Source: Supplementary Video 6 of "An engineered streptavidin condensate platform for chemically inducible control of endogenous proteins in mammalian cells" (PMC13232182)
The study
The authors express streptavidin fused to a self-assembling PB1 domain, which forms condensates in the cytosol, and use genome editing to add a short streptavidin-binding peptide (SBP) to a cell's own proteins. Biotin competes with SBP for streptavidin. They test what this does to the tagged proteins and the processes they serve.

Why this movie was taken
It applies the tool to ARPC3, a subunit of the Arp2/3 complex, which nucleates branched actin. The cells are human HT-1080 with both ARPC3 copies tagged with mScarlet-SBP, transfected with PB1-streptavidin (no fluorescent label of its own) and Lifeact-mNeonGreen. Left panel: endogenous ARPC3-mScarlet-SBP (magenta). Middle: Lifeact-mNeonGreen, marking F-actin (green). Right: merge. Biotin (2 mM in the methods) is added at time 0. Live imaging with a 60× objective, one frame per minute; the printed clock runs from -10 to 19 min. Scale bar 10 µm. Wide-field or TIRF is not specified for this movie.

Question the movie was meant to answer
Do the ARPC3 distribution, the actin signal or the cell's outline differ before and after biotin, and if so, when and where?

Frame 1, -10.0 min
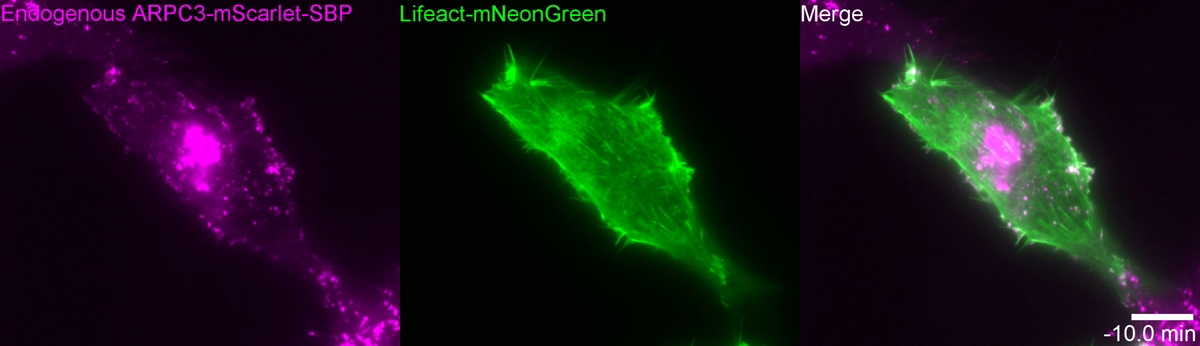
The Arp2/3 complex, of which ARPC3 is one subunit, binds the side of an existing actin filament and nucleates a branch. In migrating cells such as HT-1080 fibrosarcoma cells, the resulting dendritic networks normally push out broad, flat lamellipodia, whereas formins and bundling proteins build filopodia and stress fibres without needing branches. Here both ARPC3 copies carry SBP, so PB1-streptavidin condensates should capture the cell's own complex and hold it away from the membrane. Biotin should displace SBP and free it, testing whether released Arp2/3 can rebuild branched actin at the edge.

Ten minutes before biotin, the cell appears to be in the sequestered state. Much of its ARPC3 sits in a large central mass with little matching Lifeact enrichment, and the rest is mainly in scattered puncta. The mass is probably condensate, although the streptavidin is unlabelled and cannot confirm it. Sequestration may be incomplete: some peripheral puncta coincide with F-actin, notably in a bright patch at one corner, and could be active Arp2/3 or small condensates lying near actin. The actin is mostly linear, with fine internal fibres, a thick bundle along one straight-to-concave side and filopodia-like spikes. No broad lamellipodium is visible, as expected if branching is limited.

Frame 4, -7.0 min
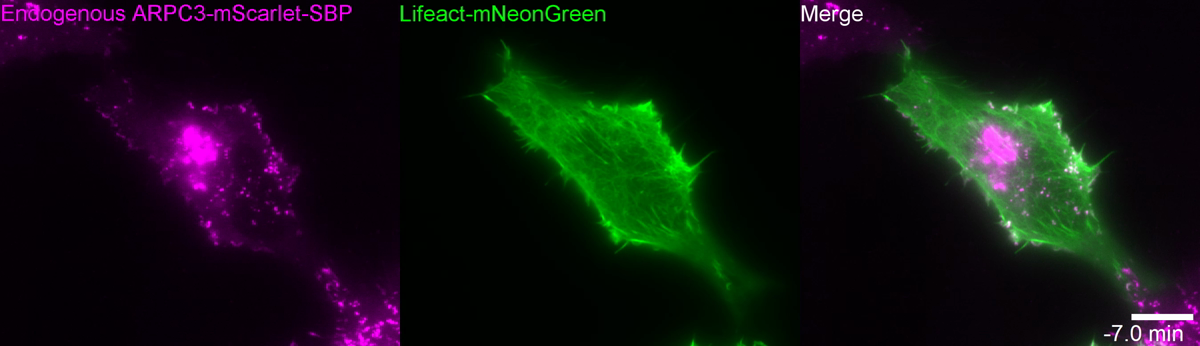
Actin keeps turning over while the cell's overall outline barely changes, giving a pre-biotin baseline of local remodelling without sustained advance. The central ARPC3 mass persists, so most of the clustered pool apparently stays sequestered. Spikes extend and retract within a minute or so; by -7 min a long one projects from the corner on the ARPC3-puncta-rich side. Filopodia-like growth of this kind can be driven by formins or Ena/VASP proteins, with little need for branching. The thick bundle along the opposite side becomes fainter and less continuous, leaving short spikes, probably as its filaments disassemble or slacken.

The bright actin patch at the narrow upper corner fades, and its ARPC3 puncta dim with it, while small curled actin structures appear beside ARPC3 puncta on the upper margin. This pairing is compatible with residual Arp2/3 activity, but a condensate moving with the membrane, or the corner lifting out of focus, could look similar. No broad lamellipodium forms.

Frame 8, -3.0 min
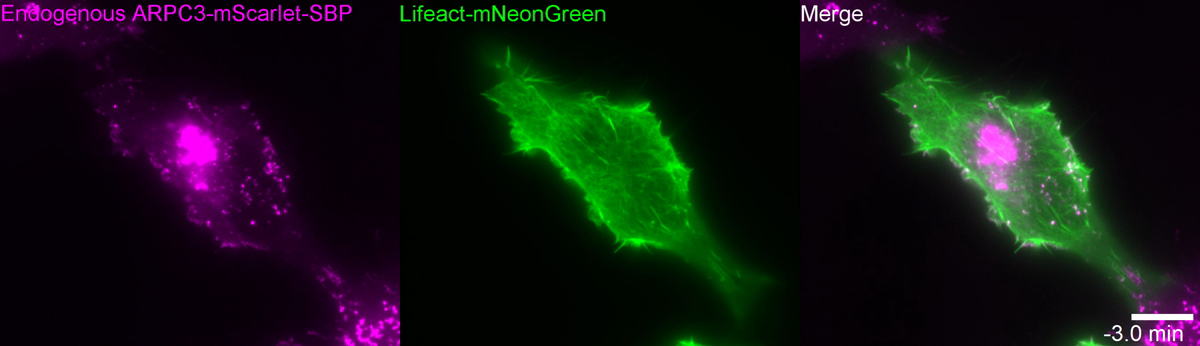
The cell keeps remodelling its edge in small, local steps while its ARPC3 stays clustered, so some protrusion precedes biotin and must be counted as baseline. The central ARPC3 mass persists, with no sign of spontaneous release. Near the narrow upper end, the formerly straight side pushes out a small, spiky lobe from about -5 min, leaving a concave edge below it. A few ARPC3 puncta lie along this lobe, so residual branching could contribute, although its spikes also fit formin or Ena/VASP growth. The lower tail looks wider too, but it is blurred and may partly be coming into focus.

On the ARPC3-puncta-rich side, the long spike retracts and the dense actin behind it thins, while many puncta remain: ARPC3 clustering alone does not sustain dense actin. At the upper margin, the curled actin gives way to a straight bundle extending inward, probably through bundling or folding of the edge. The opposite edge bundle strengthens around -5 min and then becomes patchier, so its earlier fading was fluctuation rather than lasting disassembly.

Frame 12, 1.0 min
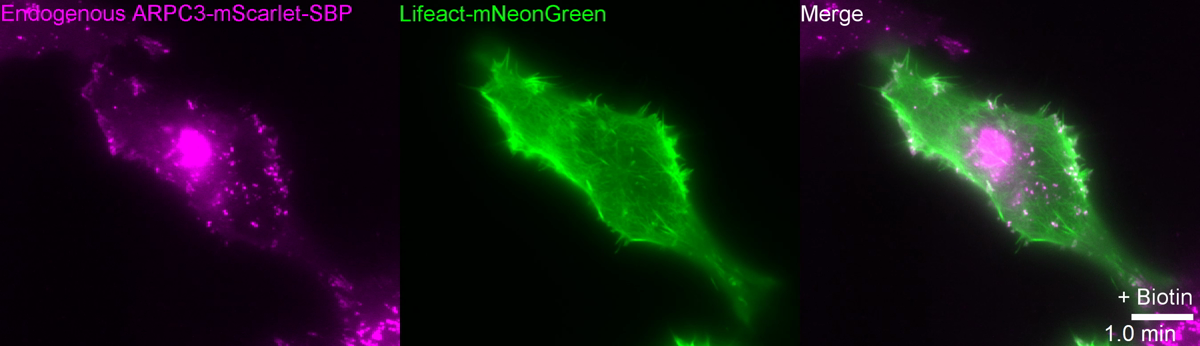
Some Arp2/3 probably escapes capture or works beside small condensates: between -2 and 0 min, before biotin, ARPC3 gathers with dense actin in the spiky lobe and in small patches down the concave side. This strengthens the case for residual branching and means that edge ARPC3 alone cannot be credited to biotin.

By 1 min, with biotin just added, the lower satellite of the central ARPC3 mass has loosened into haze and the main mass looks rounder and smoother. This could be the first SBP displacement, but most of the mass and many puncta remain, so release is at most partial. The spiky lobe has smoothed, and a broader, brighter actin band now lines that side, with ARPC3 along its upper part. Early branched assembly could do this, as could contraction or bundling. Several puncta look doubled or stretched, suggesting movement or refocusing during addition, so one frame cannot establish a response. No broad lamellipodium has formed.

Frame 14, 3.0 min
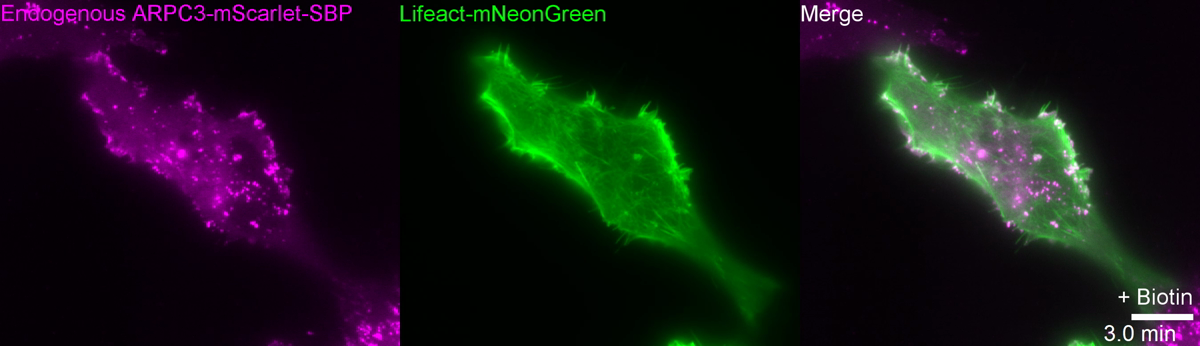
Biotin is now probably releasing the Arp2/3 complex in earnest. ARPC3 leaves the central mass, which is smaller at 2 min and only a small spot by 3 min, while diffuse ARPC3 in the cytoplasm roughly doubles between 0 and 3 min, as expected if biotin enters and occupies the streptavidin sites. The rounding and haze at 1 min now look like the start of release. Lifeact, and ARPC3 in a neighbour without visible Lifeact, brightened slightly at 1 min but did not keep climbing, so focus or brightness alone is unlikely. In the authors' movie with labelled streptavidin, condensates keep their size as biotin drives cargo out, so the vanishing mass probably reports emptying, not a dissolving scaffold.

ARPC3 also becomes more continuous along the upper margin, the concave side and the puncta-rich edge, where it overlaps dense actin. Freed complex is probably being recruited there by membrane-bound activators such as WAVE. More internal puncta stand out than before biotin. They could be endosomes gaining Arp2/3, which WASH activates there (PMC8047104), or condensates not yet emptied.

Actin lags: the edge stays spiky, the outline barely moves, and no broad lamellipodium forms. Redistribution therefore precedes any clear change in shape.

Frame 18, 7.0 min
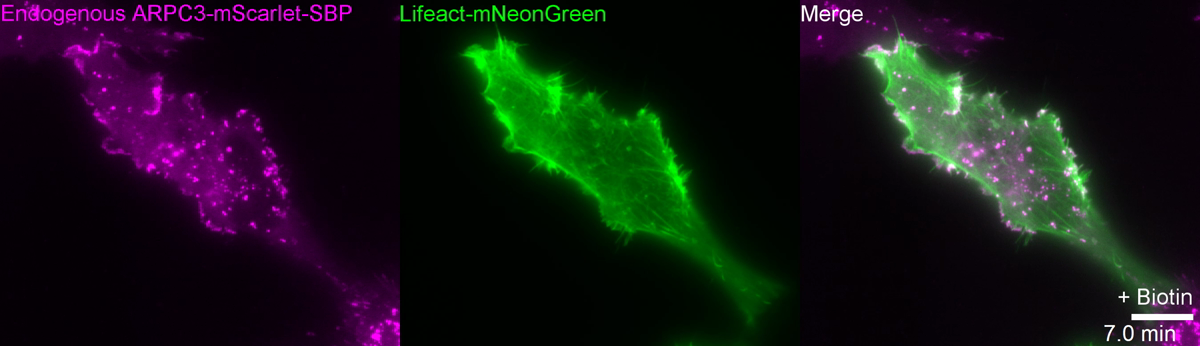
The released Arp2/3 complex now appears to be driving branched-actin assembly, locally rather than around the whole edge. At the narrow upper end, ARPC3 and actin brighten together from 4 min, and by 5 to 7 min the spiky tip has become a small, rounded, lamellipodium-like lobe with ARPC3 concentrated along its rim. On the upper margin, thin actin sheets fill in between spikes at 5 to 6 min, and a spike cluster grows into a dense ARPC3-rich band reaching inward by 7 min, probably a ruffle folding back. Small lobes also form outside the concave side while its continuous actin band thins, with ARPC3 along their edges.

Diffuse ARPC3 has stayed level since 3 min, although the last dominant central spot is gone by 7 min. Most of the releasable complex was therefore probably free by 3 min, and the later gain at the edge is recruitment from the cytoplasm more than further release. The coarse ARPC3 clusters on the puncta-rich edge, enlarged at 3 to 4 min, loosen again but remain larger than just before biotin, so they are not simply emptying. Many small puncta remain.

The lobes exceed the spiky baseline remodelling and follow ARPC3 redistribution by one to a few minutes, fitting recruitment by WAVE. However, the overall outline changes little, and ruffle thickness may exaggerate the brightness of both markers.

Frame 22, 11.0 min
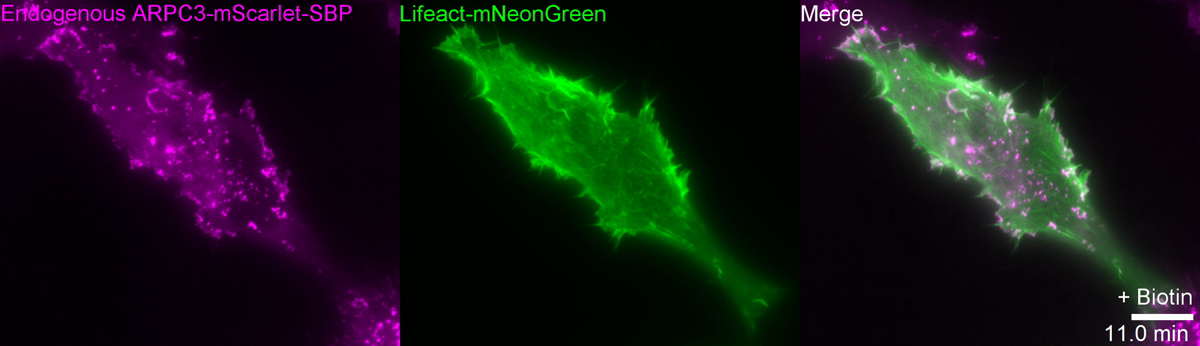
Branched-actin assembly now seems to sustain protrusion at one site, while elsewhere it feeds short-lived ruffles. At the narrow upper end, the small lobe grows into a rounded fan by 9 min and then moves further outward, becoming spikier by 10 to 11 min and overlapping a neighbouring cell. The tip gains about 3.5 µm in these 4 min. ARPC3 stays enriched near its outer rim, as expected if Arp2/3 is activated at the advancing membrane. The spikes could be filaments bundled out of the branched network.

On the upper margin, the dense ruffle breaks up and folds. From its inner end an ARPC3-rich hook opens at 9 to 10 min into a C-shaped arc, about 4 µm across by 11 min, which moves away from the margin with fainter actin along its inner side. ARPC3 on the inward-moving front suggests the leading edge of a ruffle folded back over the cell, or part of a circular dorsal ruffle, which in other cells expands from a local spot (PMC5481797). The arc stays open and no uptake is shown. Beside it, the indented margin fills with dense actin. Along the concave side, the small lobes flatten or give way to spikes and patches, so Arp2/3 recruitment there does not produce lasting advance.

Many internal ARPC3 puncta persist, so their identity remains unresolved. The cell body barely moves.

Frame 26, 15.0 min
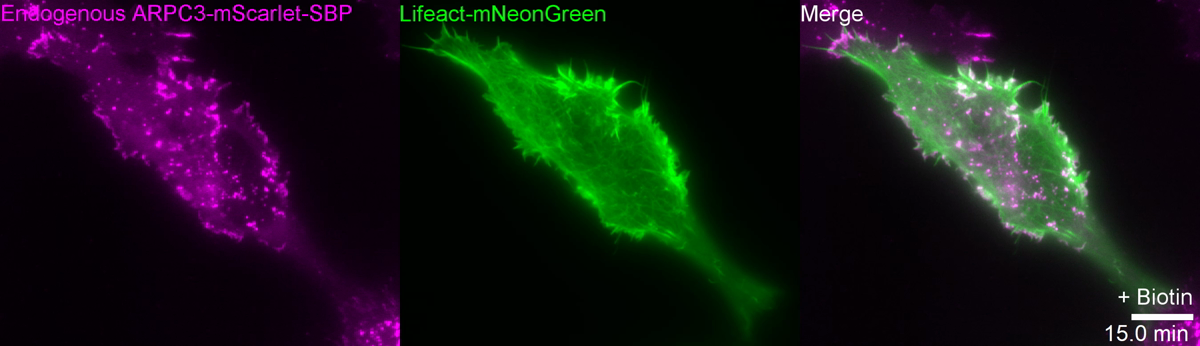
Released Arp2/3 is now probably feeding repeated ruffling, and no stable lamellipodium forms. The ARPC3-rich arc inside the upper margin thins by 12 min and only fragments remain at 13 min, without closing into a cup, which favours a folded or circular ruffle breaking down; uptake remains unshown. Dense actin on that margin then gains ARPC3 and swells into lobes at 13 min, which split into curled, spiky ruffles by 15 min. In the adjoining indentation, an ARPC3-rich band extends inward, while a spike curls around the gap.

Along the concave side, ARPC3 spreads by 13 to 15 min into a thin, more continuous rim on stretches that were nearly bare at 11 min, with small lobes and spikes. Recruitment therefore widens, but advance stays slight. The narrow-end fan is still rimmed with ARPC3 and creeps about 1 µm further, stalling at 13 to 15 min some 8 µm beyond its pre-biotin position. A second ARPC3-rimmed lobe rounds up beside it at 12 to 13 min. By 15 min the fan has narrowed and splayed into spikes, with a long bundle along its flank, while ARPC3 remains at the tip. The change to spikes thus begins before local Arp2/3 is lost.

The neighbour without visible Lifeact, which the fan overlaps, also forms an ARPC3 ring at 12 min. Its capture state is unknown, and its ARPC3 may add to the signal at the tip. Internal puncta persist.

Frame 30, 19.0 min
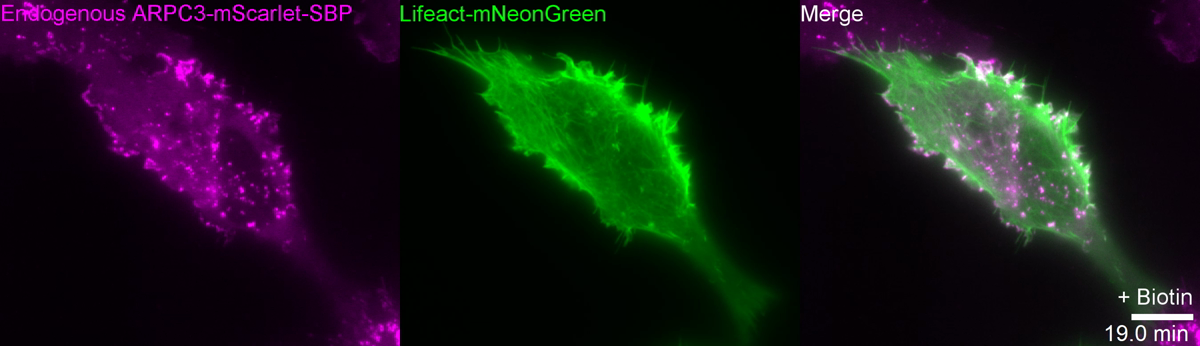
Released Arp2/3 still appears to feed local ruffling, and its activity is shifting along the edge. On the upper margin, ARPC3-rich spikes thicken into dense actin by 18 min, then open into curled ruffles by 19 min. The adjoining indentation shallows as its looping spike withdraws, and the inward actin band shrinks to an isolated remnant, probably a fold disassembling. Next to it, the puncta-rich edge pushes out a rounded, ARPC3-rimmed lobe at 17 min and thin, spike-ribbed sheets at 17 to 18 min, which partly condense by 19 min. Along the concave side, spikes give way to short, scalloped lobes rimmed with ARPC3.

At the narrow end, ARPC3 starts to fall at 17 min and largely leaves the tip by 19 min; the tip withdraws about 3 µm and the fan is reduced to long bundles, with parallel fibres clearer behind it. Losing local Arp2/3 activity would favour such linear actin, though tension could also align it. The neighbour it overlaps could also inhibit protrusion, but colliding HT-1080 cells usually do not repel each other (PMC6589087).

Internal puncta persist. Biotin is thus followed by ARPC3 redistribution, then edge ruffling and modest spreading: the cell now covers roughly 15% more area than before biotin, when its area was nearly steady, without the cell body moving away. Baseline remodelling and the lack of a no-biotin control here limit attribution.

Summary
The Arp2/3 complex adds filament branches where membrane-bound activators such as WAVE switch it on; PB1-streptavidin should hold SBP-tagged complex away from them. From -10 to 0 min, much ARPC3 sat in a central mass, probably condensate, with little matching actin. Spikes and linear bundles still remodelled, and some ARPC3 joined dense edge actin from -2 min, so capture was probably incomplete.

After biotin, the mass loosened at 1 min, was a small spot by 3 min and lost its dominant remnant by 7 min. Cytoplasmic ARPC3 doubled by 3 min and then stayed level, while edge ARPC3 kept rising, as expected if freed complex is recruited there. ARPC3-rimmed lobes and ruffles followed from about 4 min. The narrow end fanned out by 9 min, stalled at 13 to 15 min as it splayed into spikes, then lost most tip ARPC3 and drew back by 19 min; ruffling continued on the upper margin. Released Arp2/3 probably drove this ruffling, but no broad, stable lamellipodium formed and the cell body barely moved.

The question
Partly. ARPC3 distribution clearly differs: the central mass at -10 and -3 min has emptied by 3 min, with more ARPC3 in the cytoplasm and along the edges. Diffuse ARPC3 in a neighbour without Lifeact rises only slightly at 1 min, so imaging alone does not explain this. Actin changes later and locally: lobes at the narrow end from 4 to 9 min, then ruffles on the upper margin, dense at 19 min. The outline changes modestly: spread area, nearly steady before biotin, is roughly 15% larger by 19 min, and the narrow tip reaches about 8 µm further at 13 to 15 min before withdrawing about 3 µm. Because the edge already remodelled before biotin, and this is one cell without a no-biotin or untagged control, the movie supports release well but links it to the actin and shape changes only tentatively.

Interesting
1. Many internal ARPC3 puncta outlast the central mass, and more stand out after biotin than before. They could be endosomes, where WASH activates Arp2/3 (PMC8047104), or condensate still holding cargo. In the authors' movie with labelled streptavidin, condensates keep their shape but lose most SBP cargo within about 7 min, which favours endosomes. Persistence is certain, identity is not. Labelled streptavidin plus WASH or VPS35 markers would separate these.

2. An ARPC3-rich hook at 9 to 10 min opens into a C-shaped arc by 11 min, moves inward with actin along its inner side and breaks up by 13 min without closing. It could be a folded-back ruffle or part of a circular dorsal ruffle. I am moderately confident of a ruffle, not of uptake. Fluorescent dextran, faster imaging and biotin-treated cells with and without PB1-streptavidin would test this.

3. The narrow-end fan splays into spikes by 15 min, before its ARPC3 falls at 17 to 19 min, and parallel fibres then become clearer behind it. Losing branching may free actin for formins, but tension, or the neighbour it overlaps, may start the change. The order is visible; cause is a guess. Inhibiting Arp2/3 (CK-666), formins or myosin II after release, in isolated cells, would help distinguish them.

